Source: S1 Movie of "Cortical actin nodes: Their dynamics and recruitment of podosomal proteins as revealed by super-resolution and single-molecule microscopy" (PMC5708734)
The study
The authors use super-resolution and single-molecule fluorescence microscopy to examine how actin filaments are organised at and near the inner face of the plasma membrane in living cells, and test what influences that organisation.

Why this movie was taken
It is part of the basic live-cell description, with no drug and no external stimulation. It shows a fibroblastic NRK (rat kidney) cell on fibronectin-treated glass at 37 °C, expressing Lifeact-mGFP, which binds filamentous actin; brighter grey means more labelled actin. Single panel, one channel, focused on the ventral membrane (facing the coverslip), by spinning-disk confocal super-resolution (Olympus SD-OSR; about 120 nm in xy, about 400 nm in z). The paper distinguishes thick stress fibres, a fine actin filament meshwork and small, submicron bright actin clusters. One image every 0.5 s (integration time also 0.5 s) for 50 s; no clock is printed, and the file holds a few repeated frames. Scale bar 5 µm.

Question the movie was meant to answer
What do the different actin structures near the ventral membrane, particularly the small clusters, do over tens of seconds, if anything?

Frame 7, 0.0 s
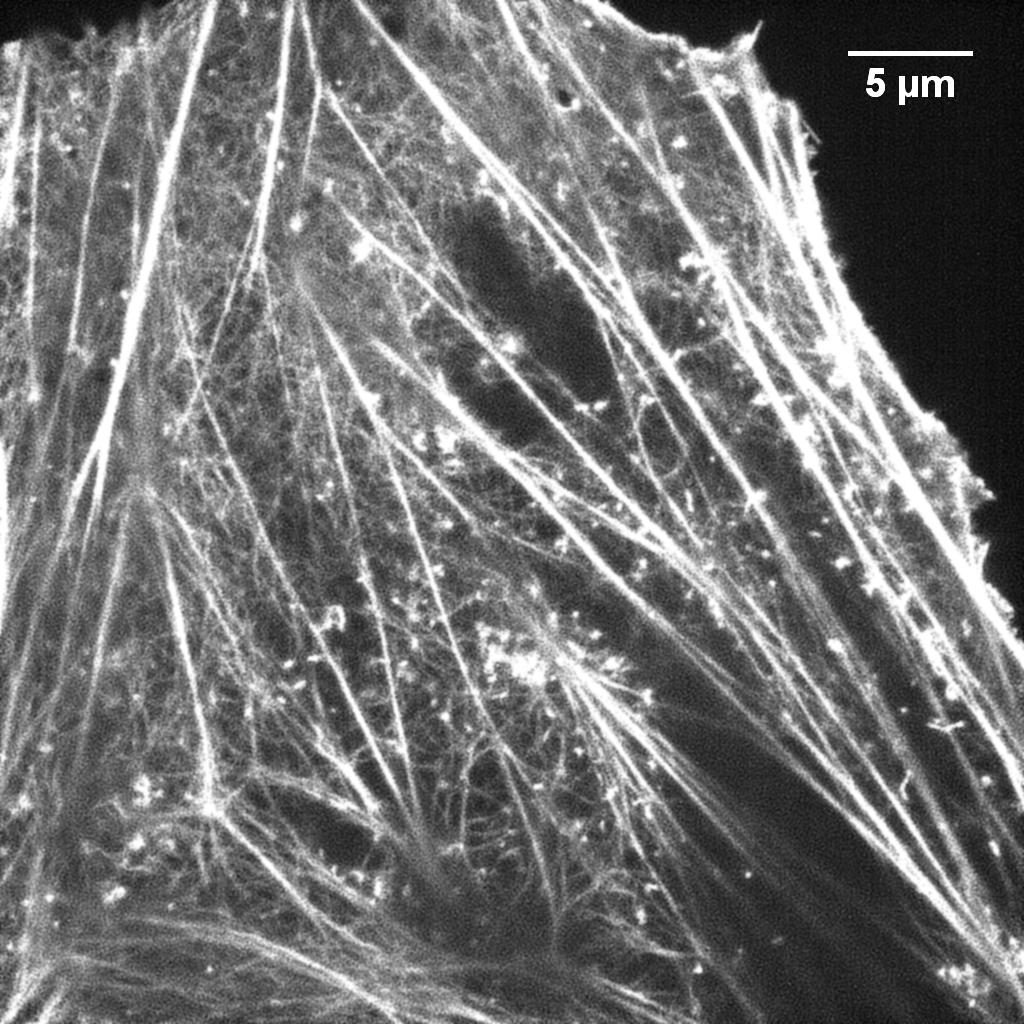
This fibroblast is spread and adherent, and it sorts its filamentous actin, reported by Lifeact-mGFP, into several structures at the membrane facing the fibronectin. Long, mostly straight stress fibres cross the cell, converge and splay, and reinforce its free edge. From other work, these are bundles crosslinked by α-actinin and tensed by myosin II, usually anchored at integrin adhesions, so the cell is probably pulling on its substrate.

Between the bundles, the cell holds a fine meshwork of thin, curving filaments, dense in some areas and sparse in others. This is the cortex that supports the membrane. The nearly empty patches may lack cortical actin, or the membrane there may lie outside the roughly 400 nm focal slice.

Submicron actin clusters dot the meshwork, sit along stress fibres and crowd where one fibre bundle fans out. Some are round, others short rods or hooks. They could be Arp2/3-branched patches, such as those at endocytic sites or on vesicles, but Lifeact alone cannot identify them.

In other cells, meshwork and patches turn over within seconds to minutes, while stress fibres last longer. The unstimulated recording asks whether these clusters stay put, move, or assemble and disassemble; one frame cannot tell.

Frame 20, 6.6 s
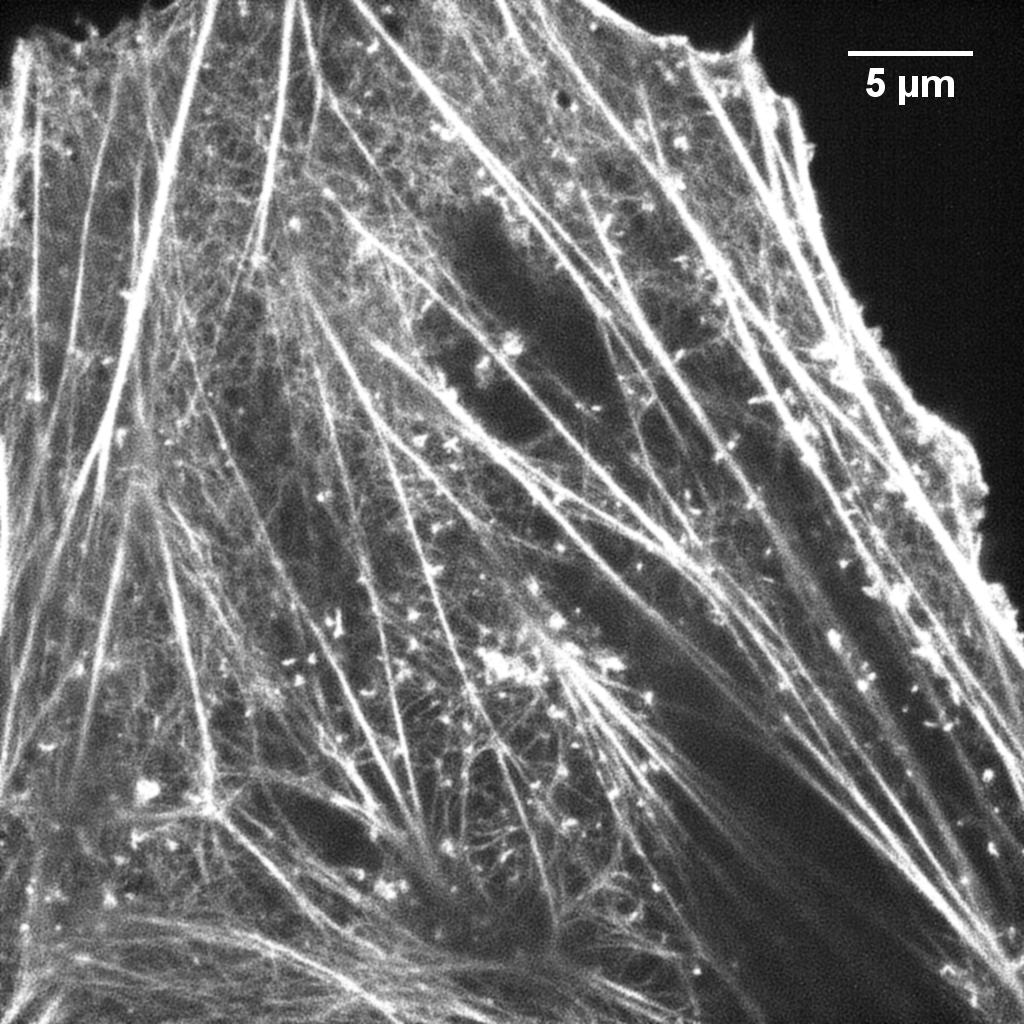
The cell remodels its small actin structures within seconds while the stress fibres hold their layout, so these populations have very different stabilities. Many clusters persist, but several change. A loose group at the lower left condenses into one bright patch, a hooked cluster between stress fibres shrinks, and a short rod appears across a fibre in the outer part of the cell as a neighbouring cluster fades. Local filament assembly and disassembly would explain this, though clusters entering or leaving the thin focal slice could look similar. The clusters that persist travel little, typically about 0.1 µm.

The meshwork also rearranges its fine filaments, and a curved loop between two outer bundles weakens.

At the free edge, outside the outermost stress fibres, the cell pushes out an actin-rich lobe by roughly half a micrometre. Its spiky margin becomes rounder and broader. This is probably a small lamellipodium or ruffle, driven by Arp2/3-dependent polymerisation against the membrane, and it arises without added stimulus.

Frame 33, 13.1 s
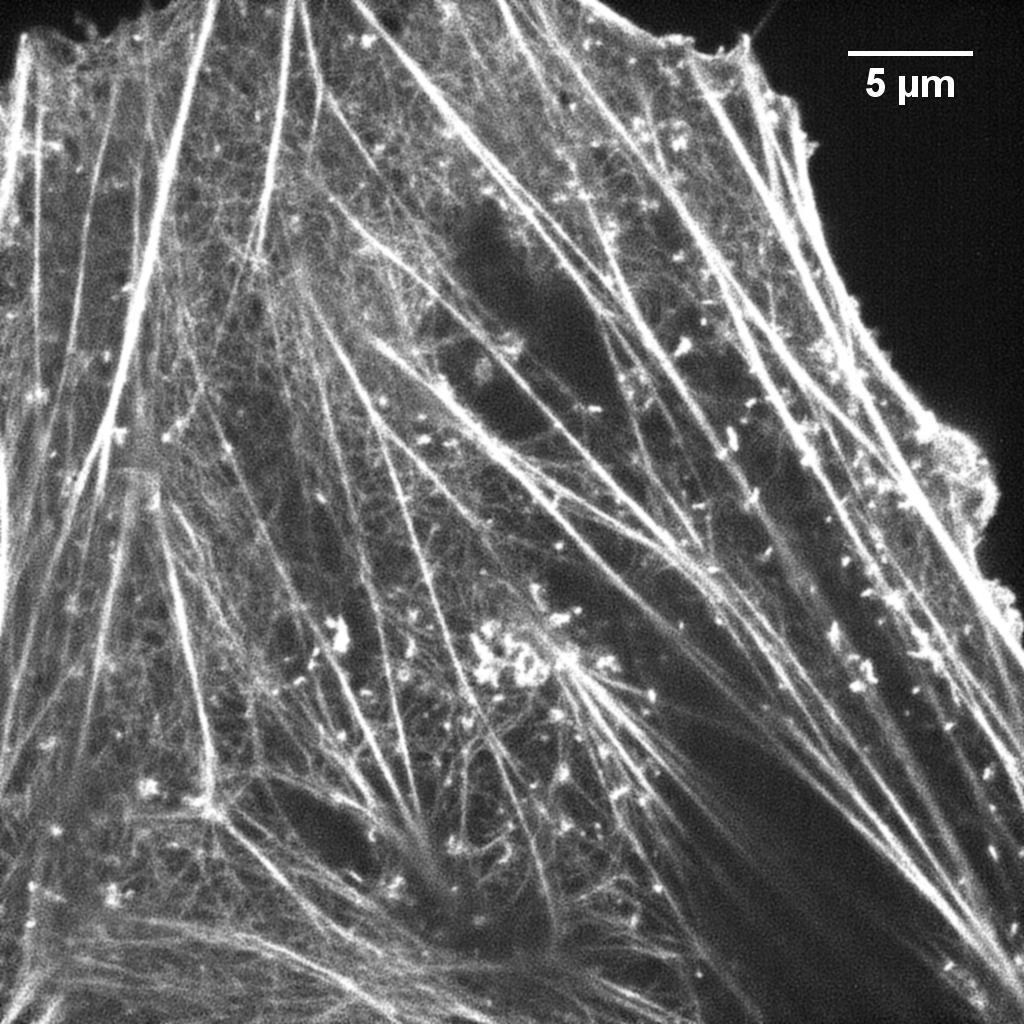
The cell keeps rebuilding its small clusters on a scale of seconds, in both directions at once. The lower-left patch that had condensed earlier shrinks to roughly half its area but stays compact, a loss larger than the general fall in signal. Clusters beside the upper stress fibres and where the outer fibres converge also fade. Meanwhile a patch between inner fibres grows, and two rods by an outer fibre brighten and thicken by about 10 s, then persist. Simultaneous gain and loss nearby argues against a focus shift as the sole cause and favours local assembly and disassembly.

At the fan-out, the crowded clump opens into curls and small rings. Actin may be wrapping vesicles or membrane invaginations there, but no membrane marker shows this.

The edge lobe advances roughly another 0.5 µm, its actin now strongest at the rim and weaker behind. That suits polymerisation at the margin with disassembly behind it. A bleb is less likely, because it would first expand without a cortex (PMC4632591), whereas this lobe carries actin throughout its advance. Stress fibres keep their layout.

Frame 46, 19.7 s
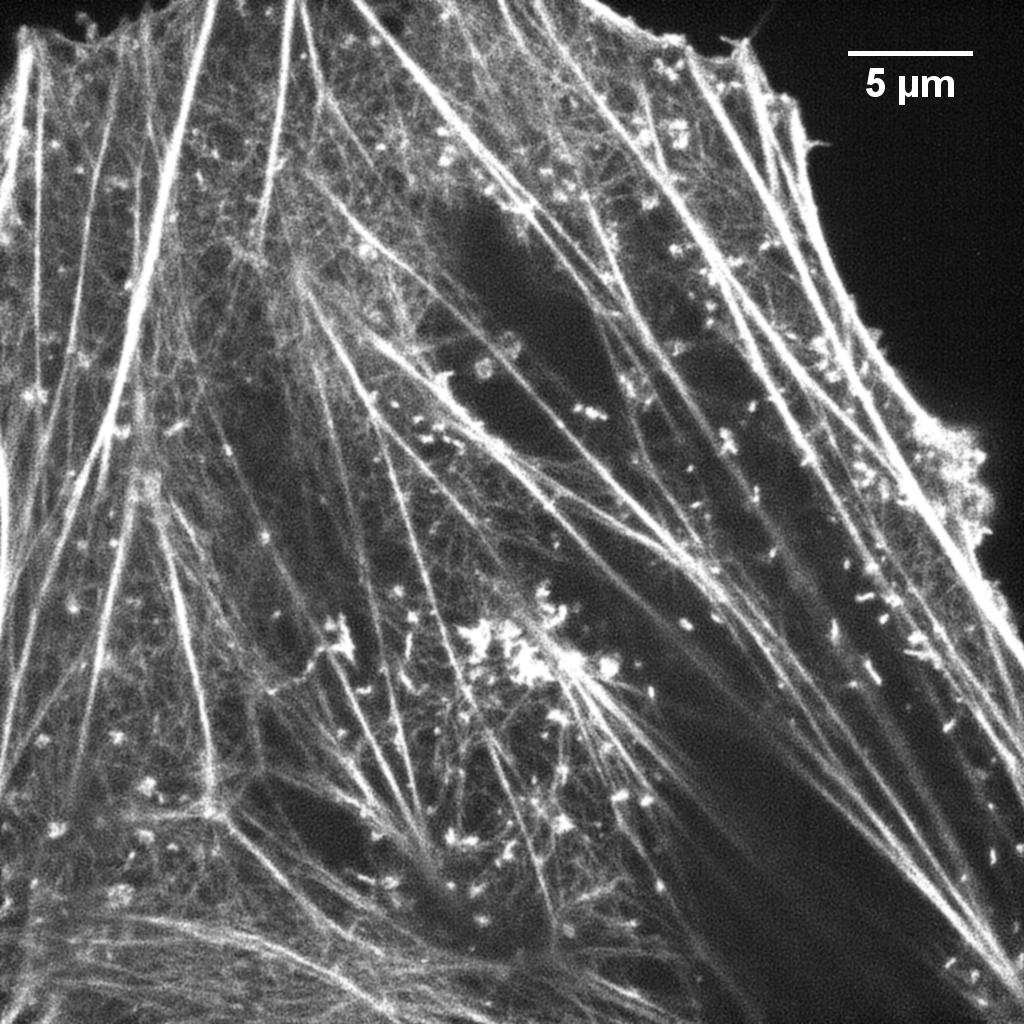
The cell stops extending its edge lobe and reorganises the actin inside it. The smooth rim breaks into patches by about 16 s, then the lobe fills with granular actin and its outline turns ragged with no further advance. A lamellipodium that has stalled and begun to ruffle would do this; a bleb whose new cortex is crumpling is possible, but fits the earlier actin-filled advance less well.

At the fan-out, the curls and rings close up into a compact, brighter mass, so that open arrangement lasted only seconds. Beside it, separate dots join into one thin curved strand leading to a persistent cluster, suggesting clusters can connect or elongate as well as brighten and fade. Nearby, another cluster slides about 0.4 µm along a stress fibre that itself stays still, probably carried by myosin or pushed by filament growth.

In the sparse area between inner fibres, a diffuse patch resolves into a ring under 1 µm wide, and a lower-left cluster swells into a rosette. Actin may be coating vesicles or invaginations, or organising itself into a ring, as in HeLa cells (about 0.5 µm, maintained by Arp2/3; PMC5316839). Elsewhere clusters fade while rods appear, and the stress fibres keep their layout.

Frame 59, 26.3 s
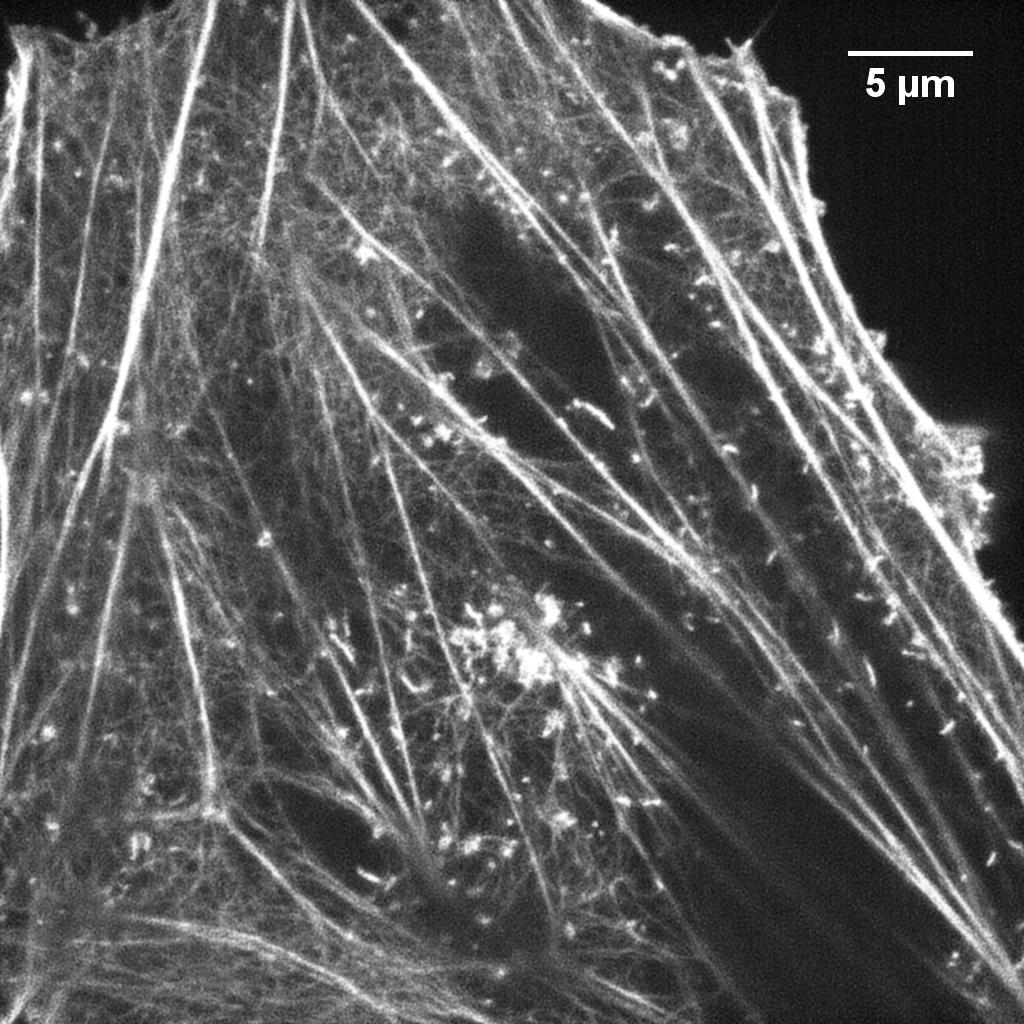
The cell takes apart the curved actin strand it had just assembled. The strand breaks into fainter segments from about 23 s and is nearly gone by 26 s, and the persistent cluster at its end splits into a few short rods. The connection therefore lasted only seconds, which fits rapid severing and depolymerisation, probably by cofilin-type factors. Neighbouring straight fibres stay sharp, so a general loss of focus or bleaching is unlikely to explain it.

At the lower left, the rosette hollows by about 21 s and is lost by 26 s, while a neighbouring cluster grows into a ring, so the cell can empty one site as it builds another beside it. In the sparse area, a short segmented rod lengthens into a curved one over 1 µm long, and separate dots beside an inner stress fibre merge into brighter clumps. Near the fan-out, a rod bends into a cup, while the compact mass loosens again into distinct puncta. The sub-micron ring loses its clear outline, so it was also transient or has left the focal slice. The cluster on the stress fibre slides on by about another 0.3 µm.

The edge lobe loses much of its granular filling and shows fine striations without clear net advance, so its actin is still reorganising. Stress fibres keep their layout.

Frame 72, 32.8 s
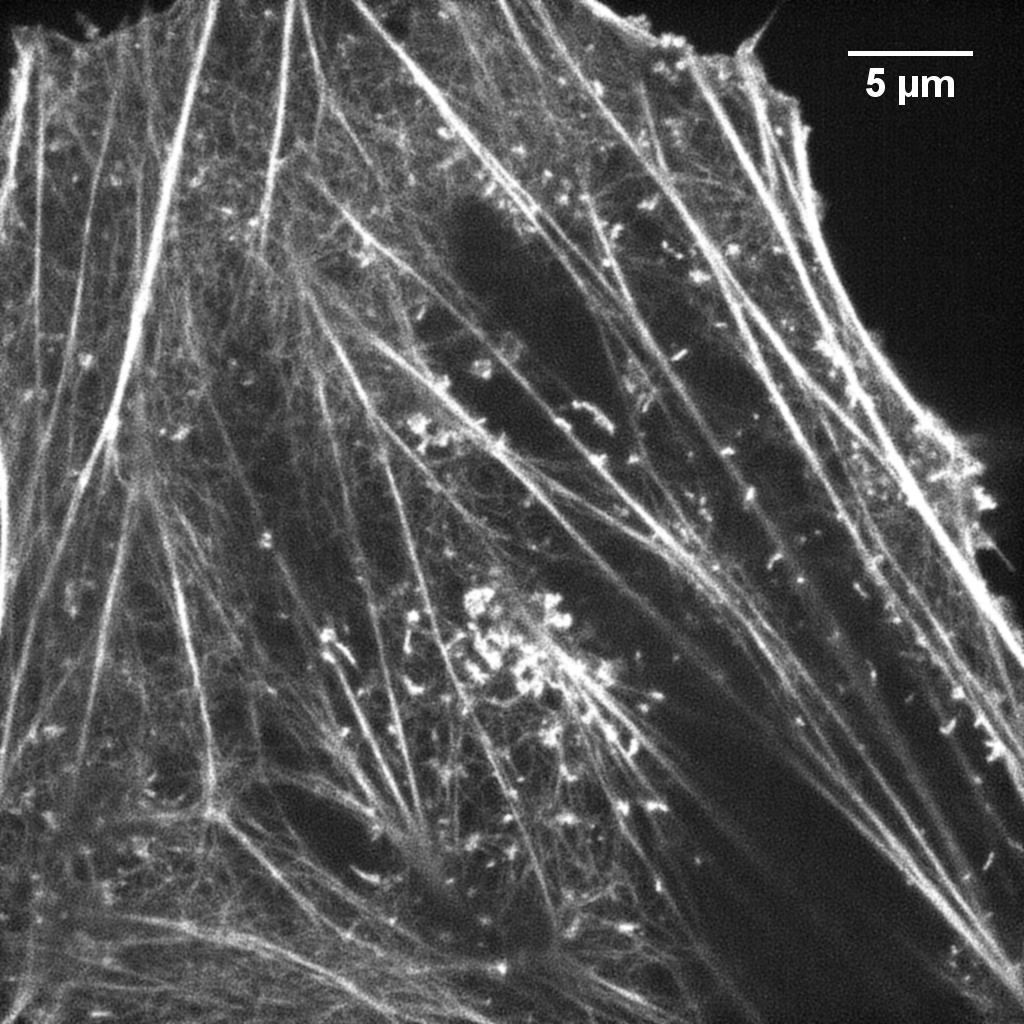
The cell redistributes actin inside the crowded fan-out without dispersing it. The dense mass opens into separate curls and partial rings by about 29 s, while small pieces on its upper side gather into one bright clump by 33 s. This is its second opening, so the crowd seems to be a lasting site whose members keep rearranging, perhaps by local polymerisation around vesicles or invaginations. A thin curved strand strengthens just beneath it, several micrometres from where the earlier strand broke up, so such connections can form at more than one site.

Nearby, the short parallel rods condense into a bright dot with a hooked tail. In the sparse area the curved rod bends into a segmented arch, and the small ring sharpens again, so its earlier dimming was not permanent loss. Clusters brighten along an outer fibre as lower-left patches fade.

The edge lobe loses its striations, and its upper corner draws back by roughly 0.3 to 0.4 µm while a thin spike appears at its lower side. From about 30 s the spike's tip extends away from a margin that is not retracting there, at about 0.25 µm/s, so this is more likely a filopodium than a retraction fibre, although a spike tilting into focus could look similar. Stress fibres keep their layout.

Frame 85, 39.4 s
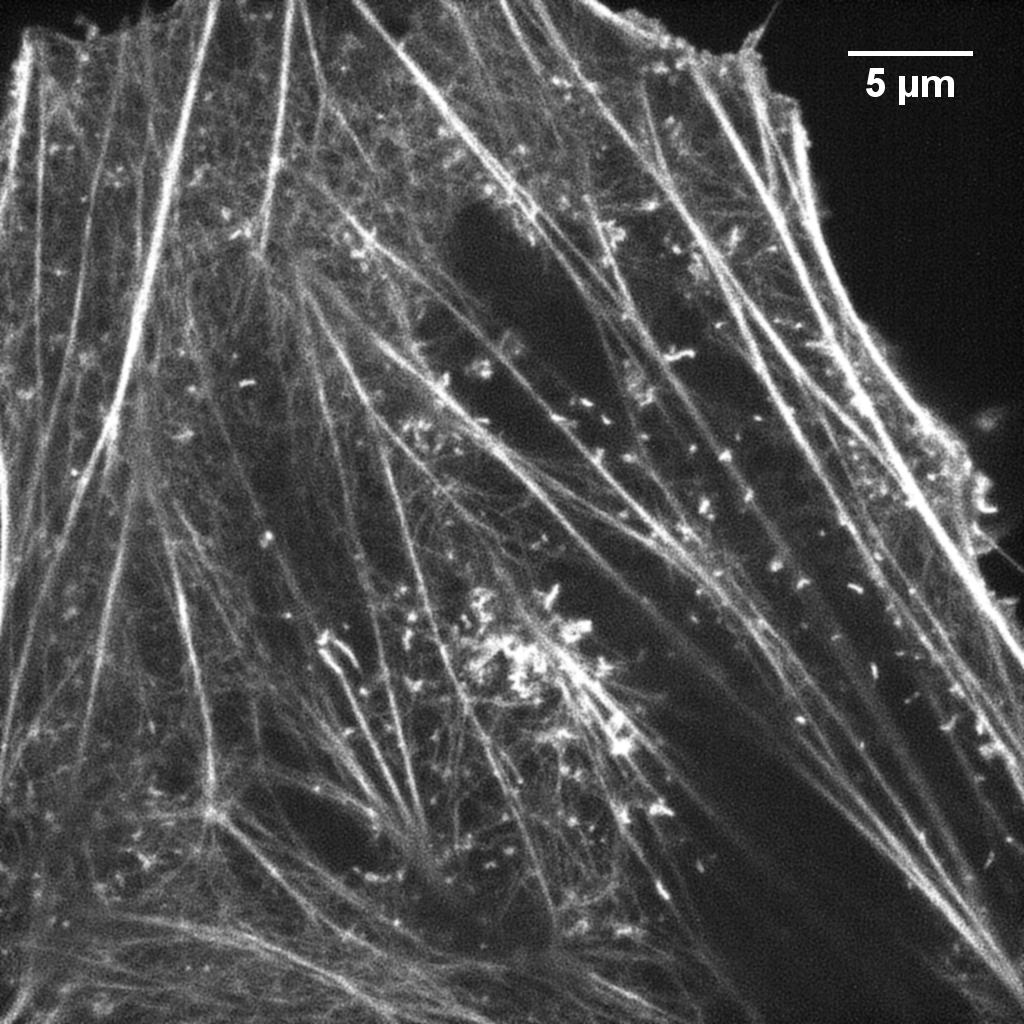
The cell shifts actin between neighbouring sites in the fan-out instead of raising or lowering it everywhere. The clump that had just gathered on its upper side opens into a fainter ring by about 36 s and keeps thinning, while a nearby clump resolves into two short rods. Over the same seconds, a hook along the splayed fibres fills into a bright patch and the central curls close up again, so assembly and loss are probably controlled locally. The thin strand beneath persists, straighter than before.

Similar turnover occurs elsewhere. In the sparse area, the segmented arch breaks into separate dots, perhaps by severing, and the cluster group beside an inner fibre steadily fades. Other clusters brighten between the outer fibres, and the hooked tail extends into a longer rod.

The edge lobe smooths its ragged upper margin as its upper corner draws back by roughly another 0.3 to 0.6 µm, and a faint patch appears just outside it, possibly a protrusion above the focal slice. Its spike lengthens beyond the imaged area and persists. Stress fibres keep their layout.

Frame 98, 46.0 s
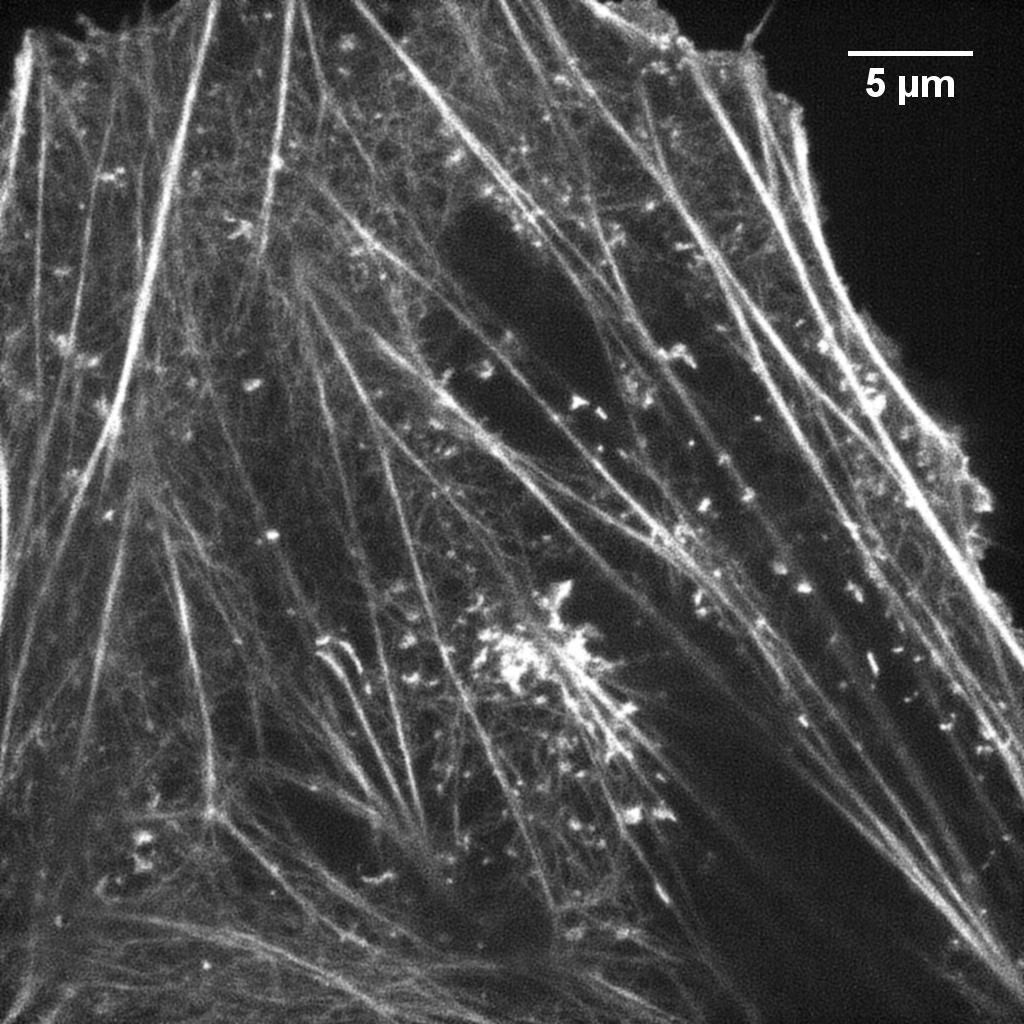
The cell keeps its actin clusters in flux to the end, building some while taking others apart. A bright patch assembles on an outer stress fibre near the edge lobe from about 44 s. In the sparse area, dots left from the broken arch gather into an angular clump, and a nearby rod bends into a thicker arch. A pair of clusters also strengthens where the inner fibres converge. At the lower left, faint clusters condense into bright patches, so that region can rebuild after fading, while clusters beside the upper fibres weaken. Recycled actin subunits probably supply new filaments, but exchange between clusters is not shown.

In the fan-out, the curls pack into a dense mass and an upper hook enlarges, as the bright patch on the splayed fibres thins into strands.

The edge lobe pulls in its toothed margin, and the faint patch outside vanishes by about 44 s, suggesting net retraction. The spike pivots toward the lobe, its outer part swinging by about 0.4 µm, then vanishes within about 2 s after 44 s. A free-swinging process fits a filopodium lifting out of the focal slice better than a retraction fibre held to the substrate. Stress fibres keep their layout.

